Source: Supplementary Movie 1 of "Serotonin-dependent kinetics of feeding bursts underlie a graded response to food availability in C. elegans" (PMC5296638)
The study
The authors confine individual adult C. elegans hermaphrodites in a custom microfluidic device, supply liquid medium with a controlled concentration of E. coli bacteria, and record movements of the pharynx (the neuromuscular feeding pump) over long periods. They test how feeding depends on food concentration and on serotonin.

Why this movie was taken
It is an example of the raw recordings. Bright-field, one panel, no fluorescent marker or colour code. The head end and front part of one worm are seen in a channel of the device. The paper tracks the grinder, a high-contrast structure in the posterior bulb of the pharynx that can move fast. Taken at 50 frames per second (20 ms per frame) and shown in real time; 243 frames would be about 5 s if none were dropped. Acquisition was at 0.65 µm per pixel with a 10x objective; it is not stated whether the movie was rescaled. No clock or scale bar is visible. Genotype and food concentration are not given for this movie.

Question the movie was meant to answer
Can movements of the pharynx be seen in a worm held in the device, and if so, where, how and when do they occur?

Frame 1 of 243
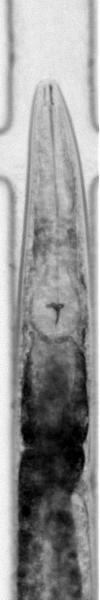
The pharynx of this adult worm is a muscular tube that pumps food from mouth to intestine, and the whole organ is visible through the transparent head. The cuticle-lined mouth leads into a thin midline lumen, running back through the corpus and narrow isthmus to the round terminal bulb, where the toothed cuticle of the grinder stands out as a dark T. Behind the bulb begins the intestine, its cells dark, probably with storage and lysosome-related granules.

In earlier work, pharyngeal muscle contracts radially to open the three-sided lumen, drawing in liquid and bacteria; relaxation expels the liquid and traps the bacteria. Isthmus peristalsis carries them back, and terminal bulb contraction rotates the grinder plates to crush them. The muscle is myogenic, but MC motor neurons drive fast pumping, M3 speeds relaxation, and serotonin, released notably by NSM neurons, promotes pumping when food is present. The experiment probes how food and serotonin set this rhythm, with the grinder as readout.

Here the channel holds the body straight. The visible anterior lumen is a narrow line, suggesting it is closed and its muscle relaxed. The grinder sits centrally, probably at rest, but one frame cannot separate a pause from the gap between pumps.

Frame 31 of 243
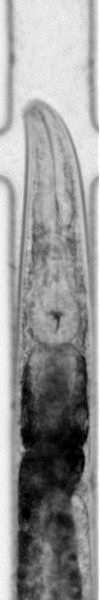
The pharynx is pumping rhythmically. The terminal bulb completes six contractions: each time the grinder tilts from its T, gathers within one or two frames into a compact cluster nearer the intestine, and is soon a T again. The plates move within a nearly still bulb, as expected when contracting muscle turns them and relaxation lets them return. The first frame therefore caught the grinder between contractions.

Front and back work together. As the plates gather, the corpus lumen widens and a dark line runs into the anterior isthmus; both fade with the T, whether the head is straight or bent. By the end the posterior corpus lumen is dark again with the grinder still a T, probably the next onset.

Contractions recur every four or five frames, nominally about 90 ms. Even optically paced pharynxes rarely follow 7 per second (PMC4585839), so each frame step is probably longer than 20 ms.

The nose first extends slightly. It then bends to one side and pulls back over about the last ten frames, probably by stronger body-wall muscle contraction on that side, and the bulb is carried slightly backward.

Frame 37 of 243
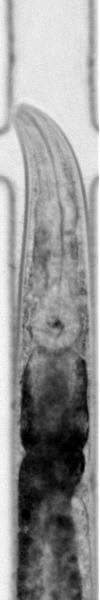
The terminal bulb contracts twice more in quick succession. The grinder's resting T collapses within one frame into a compact cluster shifted toward the intestine, stays so for two frames, reopens as a T for two, then gathers again and is compact at the end. The plates are probably swung backward by radial bulb muscle, then recoil as it relaxes.

The onsets keep the same four-to-five-frame spacing as before. Such a regular rhythm suggests that frames were thinned evenly rather than lost at random. If every second frame were kept, one cycle would last roughly 180 ms, or between five and six pumps per second, close to the top of the range expected for this muscle. This remains a guess about the recording.

The corpus lumen opens with both collapses, and the posterior corpus darkens before the plates have fully gathered. During the second, a fine line runs through the isthmus toward the bulb. Meanwhile the head bends further, retracts and then largely holds, pulling the bulb backward, so pumping continues during body-wall movement.

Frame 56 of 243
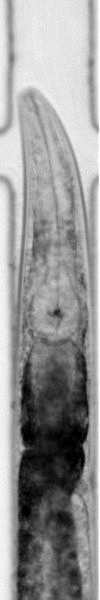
The pharynx keeps pumping, and its front and back work together. The terminal bulb relaxes from its compact state and completes three more contractions, then ends compact in a fourth. Each is separated by a return to the T and they come every four or five frames, so the rhythm is unbroken while the head is held bent.

The lumen of the posterior corpus and anterior isthmus is dark and distinct when the grinder is compact, and faint when it is a T. In some cycles the posterior corpus is already dark while the grinder is still a tilted T, so its muscle probably begins contracting slightly before the plates turn. Because this alternates while the head moves smoothly, coupled opening is more likely than a focus change. In other work, the corpus, anterior isthmus and terminal bulb contract almost together, coupled electrically, so bacteria are drawn in as others are crushed (PMC6499512).

Meanwhile the head partly straightens and moves forward, carrying the bulb with it, probably as the body-wall muscle on the bent side relaxes.

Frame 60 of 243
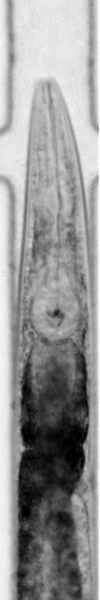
The terminal bulb completes one relaxation and starts a new contraction. The grinder springs from its compact form to a T within one frame and holds it for the next. It is then caught partway, its crossbar shortened and its stem tilted, before gathering into a compact cluster nearer the intestine. That intermediate supports plates being swung backward by the bulb muscle, since the bulb itself hardly moves.

By the end, the corpus lumen is darker and broader, continuing into the anterior isthmus, which fits simultaneous opening at the front. The walls of the mouth cavity sharpen as the head straightens, so tilt may add to the contrast, but the lumen has opened with every earlier contraction too. No opening travels down the posterior isthmus, so I see no sign of peristalsis.

Compact to compact again takes four frames, which keeps the regular rhythm.

Body-wall muscle meanwhile brings the head almost straight, and pumping continues through the movement.

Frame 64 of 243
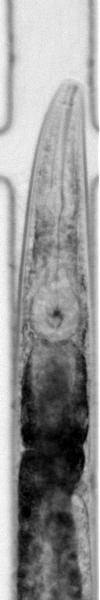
The pharynx completes another relaxation and begins a new contraction, and the link between its front and back is now stronger. The corpus lumen is broad when the grinder is compact at both ends of the interval, and a narrow line between. Because it widens again with the head at a different angle, tilt or focus is an unlikely explanation. Radial muscle is probably opening the corpus to take in liquid as the bulb turns the plates.

The corpus has already narrowed while the grinder is still partway back to its T. That suggests its muscle relaxes slightly ahead of the bulb, although this rests on one frame. The T holds for two frames before the plates gather again; in the second, the posterior corpus lumen is already dark.

Body-wall muscle meanwhile swings the head across the midline into a bend. The nose moves in small, even steps and then about three times as far in the last one. Since the pump keeps its four-frame cycle across that step, the swing itself probably accelerates.

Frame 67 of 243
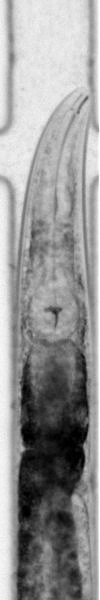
The pharynx finishes one pump and begins another, with the corpus leading the bulb both times. In the first frame of the interval, the corpus lumen has already thinned while the grinder is still compact, and the grinder becomes a T one frame later. This second example supports the earlier suggestion that corpus muscle relaxes slightly ahead of the bulb. M3 neurons, known to hasten relaxation, may contribute.

By the end, the posterior corpus lumen is dark and broad again, but the grinder remains a T, at most slightly tilted. The anterior corpus lumen is still narrow and the anterior isthmus lumen faint, so the first visible opening is in the posterior corpus, not at the mouth end. MC neurons synapse on the muscle near the junction of corpus and isthmus, and electrical coupling recruits the bulb, which they do not innervate (PMC6499512). That arrangement could explain this order.

Body-wall muscle meanwhile deepens the head bend while the bulb hardly moves. The sharper mouth cavity walls probably reflect tilt, which might also affect lumen contrast.

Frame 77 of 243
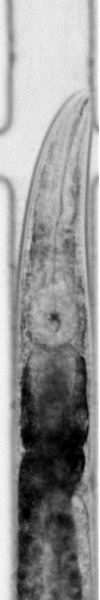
The pharynx completes the pump it was starting, makes another and is compact in a third, so rhythmic feeding continues while the head bend is largely held. The corpus widening at the start is followed by collapse of the grinder toward the intestine, supporting the earlier reading of a contraction beginning in the corpus. The sequence repeats: the posterior corpus lumen darkens while the grinder is still a tilted T, and the plates then gather. Corpus muscle therefore probably contracts slightly before the bulb.

Between contractions, the grinder springs back to a T and the corpus lumen thins, as muscle relaxation should trap bacteria and expel liquid. In the final contraction the lumen is broad along much of the corpus while the mouth cavity walls blur, so shared sharpening through tilt explains the widening less well.

During the first collapse, a fine line runs through the isthmus into the bulb, but no travelling opening shows peristalsis. Some compact states last two frames and others one, so spacings of three to five frames between them still fit a steady rhythm.

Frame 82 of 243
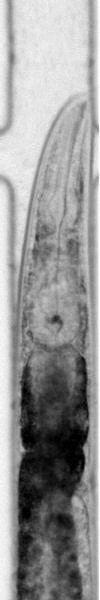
The pharynx relaxes from one pump and contracts again, and this cycle supports excitation spreading from corpus to bulb at onset. The grinder springs from compact to T within a frame and holds for two frames. Its stem then shortens and tilts before the plates gather nearer the intestine. At that halfway stage the posterior corpus lumen is already darker while the anterior isthmus is still faint. One frame later a distinct line continues from the corpus into the isthmus. The mouth cavity walls blur meanwhile, so a general sharpening is unlikely to explain it.

At the end of the first pump, the anterior corpus lumen has narrowed while the grinder is still compact, but the posterior corpus stays dark and wide until the T returns one frame later. The anterior corpus therefore again relaxes ahead of the bulb, with the posterior corpus closing later than the anterior part.

The bulb's rear edge shifts slightly toward the intestine as the plates gather, perhaps because of muscle pull or the slight head retraction. No travelling isthmus peristalsis is visible.

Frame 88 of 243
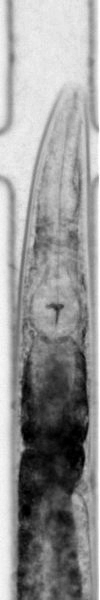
The pharynx relaxes, completes one more full pump and ends at rest, so feeding continues as the head straightens. Relaxation at the start is caught partway: the grinder is still bunched, but its stem is re-forming, and the lumen of the corpus and anterior isthmus has already thinned. A T follows one frame later. This again favours the corpus relaxing slightly before the bulb, by less than one frame.

The next contraction starts with the posterior corpus lumen darkening while the grinder is still a T. The plates then tilt and gather toward the intestine as the line extends into the isthmus, again consistent with excitation spreading backward. They recoil to a T within a single frame, faster than they gathered. No travelling isthmus opening is visible.

Body-wall muscle on the bent side is probably relaxing: the nose swings back toward the midline and extends forward, while the bulb moves forward only slightly.

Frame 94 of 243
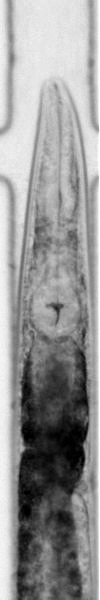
The pharynx completes one full pump and starts another while the head keeps swinging. The posterior corpus lumen has darkened and the anterior lumen is beginning to widen while the grinder is still a T. The plates then tilt and gather toward the intestine over two frames, as the corpus opens further and a distinct line extends from the posterior corpus into the isthmus. This again fits contraction starting in the corpus.

Relaxation follows the same order: the corpus lumen has narrowed to a thin line while the grinder is still bunched around its re-forming stem, and the T returns one frame later. This adds support for the corpus relaxing slightly first. The recoil takes about as long as the gathering here; whether it is caught partway probably depends on where the frames fall in the cycle.

By the end, the posterior corpus lumen is dark again with the grinder still a T, probably the next onset. Body-wall muscle meanwhile brings the nose back to the midline, with the bulb nearly still. No travelling isthmus peristalsis is visible.

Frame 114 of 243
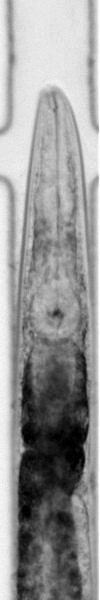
The pharynx makes five more pumps without a pause and ends compact in the last. The contraction announced by the dark corpus lumen follows at once: the plates tilt and gather in the next two frames. From then on the grinder returns to a T between contractions and gathers again every four or five frames, so the rhythm is unchanged.

Several cycles repeat the same order. The posterior corpus lumen turns dark while the grinder is still a T, the plates then gather as a dark line reaches into the anterior isthmus, and the corpus lumen is thin again while the grinder is still bunched around its stem. Corpus muscle therefore probably both contracts and relaxes slightly before the bulb, as expected if excitation spreads backward.

Body-wall muscle first extends the nose slightly, then pulls it back; the bulb follows by much less. The nose blurs and the mouth cavity looks shorter, so the head is probably both shortening and tilting out of focus. Pumping persists through this movement. No isthmus peristalsis is visible.

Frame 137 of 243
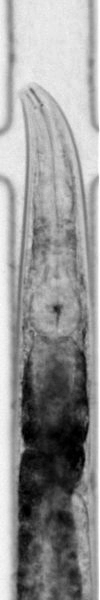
The pharynx makes four more complete pumps through another head swing, and a fifth contraction is relaxing as the interval ends. The grinder passes from compact to T and back every four or five frames, with no pause. At the end it is bunched around a re-forming stem while the corpus lumen has already faded, the usual picture of the corpus relaxing slightly before the bulb.

Each gathering comes with a broad anterior corpus lumen and a dark, kinked line from the posterior corpus into the isthmus, and each T with a thin one. The posterior corpus again darkens while the grinder is still a T, for example just before the plates gather after the nose has fully retracted, which fits contraction starting in the corpus.

Body-wall muscle briefly retracts the nose, then extends it and bends it to one side. The mouth cavity walls sharpen as the head tilts back into focus, but the bulb barely shifts, so the grinder's changes are its own. No isthmus peristalsis is visible.

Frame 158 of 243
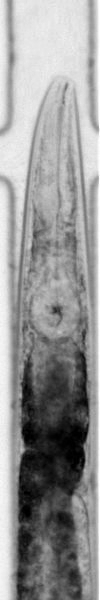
The pharynx completes four more pumps as the head swings from one side across to the other, and is gathering for a fifth at the end. The bunched grinder at the start opens into a T, so that contraction was ending. The plates then gather and recoil every four or five frames throughout the swing.

The order within a pump holds. The posterior corpus lumen darkens while the grinder is a tilted T. The anterior corpus then forms a broad band and the kinked line reaches the isthmus as the plates gather. The corpus lumen is thin again while the grinder is still bunched. Excitation spreading from corpus to bulb would explain the onset; an earlier relaxation of the corpus would explain the ending.

Body-wall muscle first deepens the bend slightly, then straightens the head and carries it past the midline, fastest late in the interval, while the bulb stays almost still. The fastest part of the swing brings no visible break in pumping. No isthmus peristalsis is visible.

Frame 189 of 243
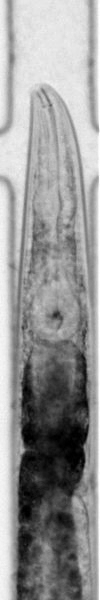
The pharynx completes seven more pumps and ends compact in the next, while the head makes a full swing from one side to the other. The grinder returns to a T between contractions and gathers again every four or five frames, so neither the straightening nor the new bend interrupts the rhythm.

The corpus lumen keeps opening with each gathering. In several cycles the posterior corpus line is dark while the grinder is still a T, and in several others the corpus is thin again while the plates are still bunched around their stem. Both fit corpus muscle acting slightly before the bulb. A faint line reaches along the isthmus in some compact views, but it appears together with the gathered grinder and does not travel backward afterward, so it does not look like peristalsis.

Body-wall muscle first deepens the bend, then straightens and extends the head, and finally bends it sharply the other way, fastest at the end. The nose retracts then and the bulb shifts slightly toward the intestine, much less than the nose. Both mouth cavity walls become distinct, probably because the head rolls or tilts.

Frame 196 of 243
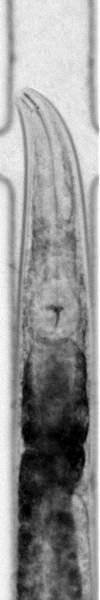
The pharynx relaxes, completes another pump and returns to rest while the head bends further. The first relaxation is caught partway: the anterior corpus lumen has already narrowed while the grinder is still bunched around its re-forming stem, and a full T follows one frame later. This again supports the corpus relaxing slightly before the bulb.

In the next contraction, the posterior corpus darkens while the grinder is still a T. The anterior lumen is then a broad band as the plates gather; it has begun to narrow by the time they lie nearest the intestine. The grinder recoils to a T within one frame, and the whole corpus lumen is thin in that same frame, so corpus and bulb finish together at this time resolution. In the last frame the grinder is still a T but the posterior corpus line is dark again, probably the next onset.

Body-wall muscle draws the nose sideways and slightly back, more slowly toward the end, while the bulb stays almost still. No isthmus peristalsis is visible.

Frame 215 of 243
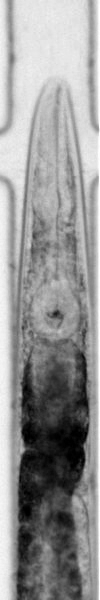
The pharynx completes four more pumps as the head straightens out of its bend and ends compact in a fifth. The grinder recoils to a T after each contraction and gathers again every four or five frames, so there is no pause.

Front-to-back coupling holds: when the plates gather, the anterior corpus lumen is a broad band and a dark, kinked line marks the posterior corpus. The posterior line darkens while the grinder is still a T before it gathers, which again fits corpus muscle contracting before the bulb. At the other end of the pump, the corpus lumen is thin while the grinder is still bunched around its stem, so corpus muscle probably also relaxes slightly first.

Body-wall muscle on the bent side is probably relaxing as the opposite side shortens: the nose first extends, then swings to the midline, fastest at the end, while the bulb barely moves. The mouth cavity walls blur, suggesting tilt or roll, but the grinder stays sharp, so its changes are its own. No isthmus peristalsis is visible.

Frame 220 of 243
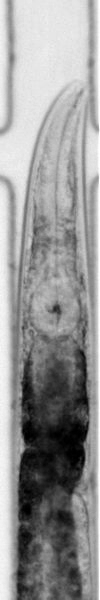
The pharynx relaxes, contracts fully again and is relaxing once more by the end, so pumping continues through a new head bend. Both relaxations look alike: the grinder is still bunched around its re-forming stem, but the anterior corpus lumen has already narrowed and the posterior corpus line has faded. A full T follows the first one frame later. These two examples again favour the corpus relaxing slightly before the bulb.

Between them, the posterior corpus lumen darkens and widens locally while the grinder is still a T. The plates then gather toward the intestine, and the line extends into the isthmus, again fitting contraction that starts in the corpus. The rear edge of the bulb shifts slightly backward with each gathered state, probably pulled by its own muscle.

Body-wall muscle meanwhile bends the nose steadily past the midline with the bulb otherwise still. No isthmus peristalsis is visible.

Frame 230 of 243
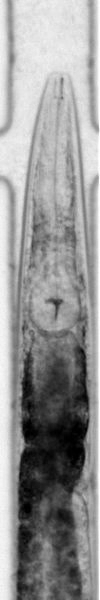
The pharynx relaxes, makes two more pumps and ends at rest as the head straightens. In the first, the posterior corpus lumen is dark and locally wide while the grinder is only a slightly tilted T; one frame later the anterior lumen is broad and the plates are gathering. This again fits corpus muscle contracting before the bulb. After a full T with a thin lumen, the second contraction passes through a tilted grinder to a compact one near the intestine, and the posterior corpus line extends into the isthmus. Its relaxation is caught partway: the corpus lumen is already thin while the grinder is still bunched around its re-forming stem, and the T follows one frame later. The corpus again relaxes slightly first. The two pumps keep the four-to-five-frame rhythm.

Body-wall muscle on the bent side is probably relaxing: the nose extends a little and swings back toward the midline in small, fairly even steps. The bulb's rear edge shifts backward only with each gathered state, supporting pull by its own muscle. No isthmus peristalsis is visible.

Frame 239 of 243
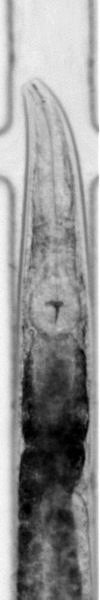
The pharynx makes two more pumps and ends at rest while the head bends again. Each begins in the corpus: the posterior corpus line darkens and the anterior lumen starts to widen while the grinder is still a T, once nearly upright and once slightly tilted. In the first, the plates are then gathering as the corpus forms a broad band, and one frame later the corpus lumen has already thinned while the grinder is still bunched around its stem. That again favours the corpus relaxing slightly first. In the second, the plates gather and move nearer the intestine as the kinked posterior line reaches the isthmus; the anterior lumen is still fairly broad when the plates are compact, and both are at rest one frame later.

The pumps are again four to five frames apart.

Body-wall muscle on one side probably shortens, carrying the nose steadily sideways and slightly back. The bulb stays in place apart from its rear edge, which shifts backward during the second contraction. Pumping has thus persisted through every head swing, with no visible isthmus peristalsis.

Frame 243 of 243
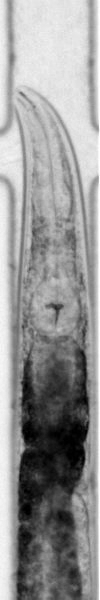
The pharynx completes one more whole pump, rest to rest, and it shows the full sequence pieced together from earlier cycles. The anterior corpus lumen widens and the posterior corpus line darkens while the grinder is still a tilted T. One frame later the plates are gathered near the intestine and the kinked line runs into the isthmus. The corpus lumen then narrows and its posterior line fades while the grinder is still bunched around its stem, and the T returns last. Corpus muscle therefore probably both contracts and relaxes slightly before the bulb here, as expected if excitation spreads backward.

Body-wall muscle keeps bending the head, moving the nose sideways and back with the bulb almost still. The movie thus shows 54 coupled contractions of corpus and bulb, one every four or five frames, with no pause and no clear isthmus peristalsis. Counted per frame the rhythm is regular, but the nominal 20 ms step would make it about 11 pumps per second, so the absolute rate stays uncertain. Without food or serotonin information, it cannot say what drives the pumping.

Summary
The pharynx is a muscular tube that draws in bacteria, filters them and crushes them. Radial contraction opens its lumen, and terminal bulb muscle turns the grinder plates. Times here are nominal.

At 0 s (frame 1) the lumen is thin and the grinder is a T, so the muscle is probably relaxed. Pumping starts within the next few frames and never stops: the grinder gathers toward the intestine 54 times by 4.84 s (frame 243), once every four or five frames (mean 4.5), with no pause. The cycle shortens slightly, from about 4.6 to 4.3–4.4 frames. Each time, the corpus and anterior isthmus lumen opens with the bulb. The posterior corpus darkens first, while the grinder is still a T; the corpus closes before the T returns.

Body-wall muscle swings the head from side to side throughout, with bends near frames 40, 70, 142, 166, 199, 220 and 243, and a retraction near frame 119. The bulb moves much less. At 20 ms per frame the rhythm would be about 11 pumps per second, implausibly fast, since even optically paced pharynxes rarely exceed 7 (PMC4585839). The regular spacing argues against random frame loss. The companion close-up of a grinder has a cycle of about nine frames, twice as long, so every second frame was probably kept here, giving roughly 5.6 per second.

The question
The movie answers "where" and "how" clearly. Pharyngeal movements are visible in the confined worm. In the terminal bulb, the grinder switches between a resting T (frames 1, 93, 243) and a compact cluster near the intestine (frames 5, 64, 241). In the corpus and anterior isthmus, the lumen widens or darkens around the same contraction (frames 57–67, 83–94 and 239–243 show this best). "When" is answered relative to the frame count: pumping is continuous and regular, including during head bends, and the grinder is away from its T for about two-fifths of each cycle. The absolute rate depends on the uncertain frame interval. Without food or serotonin information, the movie cannot test their effects.

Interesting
1. The first visible opening is in the posterior corpus, about a sixth of a cycle before the grinder moves; the anterior corpus, anterior isthmus and grinder follow nearly together (averaged over all cycles). MC neurons synapse near the corpus–isthmus junction, and electrical coupling recruits the bulb (PMC6499512), so excitation may start there. A small opening may simply be easiest to see in the posterior corpus, so confidence is moderate. High-speed muscle calcium imaging in wild type, gap-junction mutants such as *eat-5*, and worms lacking MC would test this.

2. The corpus and isthmus close before the grinder returns, by about a tenth of a cycle or less. This is less than half a frame, which is why single pumps show it only sometimes. Comparing this lead in complete recordings of worms with and without M3 would show whether M3 sets it.

3. Pumping persists through every head swing without a visible break. Tracking nose angle and grinder phase in longer recordings, with and without body-wall paralysis, would show any subtler coupling.

4. I saw no opening travelling along the posterior isthmus after a pump. A faint line there appears only in step with the grinder. Peristalsis is known to be infrequent and to follow a pump (PMC6499512), so it may not have occurred in this short clip, or it may be too faint to see; confidence is low. Fluorescent bacteria or beads filmed at higher magnification could separate these. M4-ablated worms, which lack peristalsis, would be a negative control.

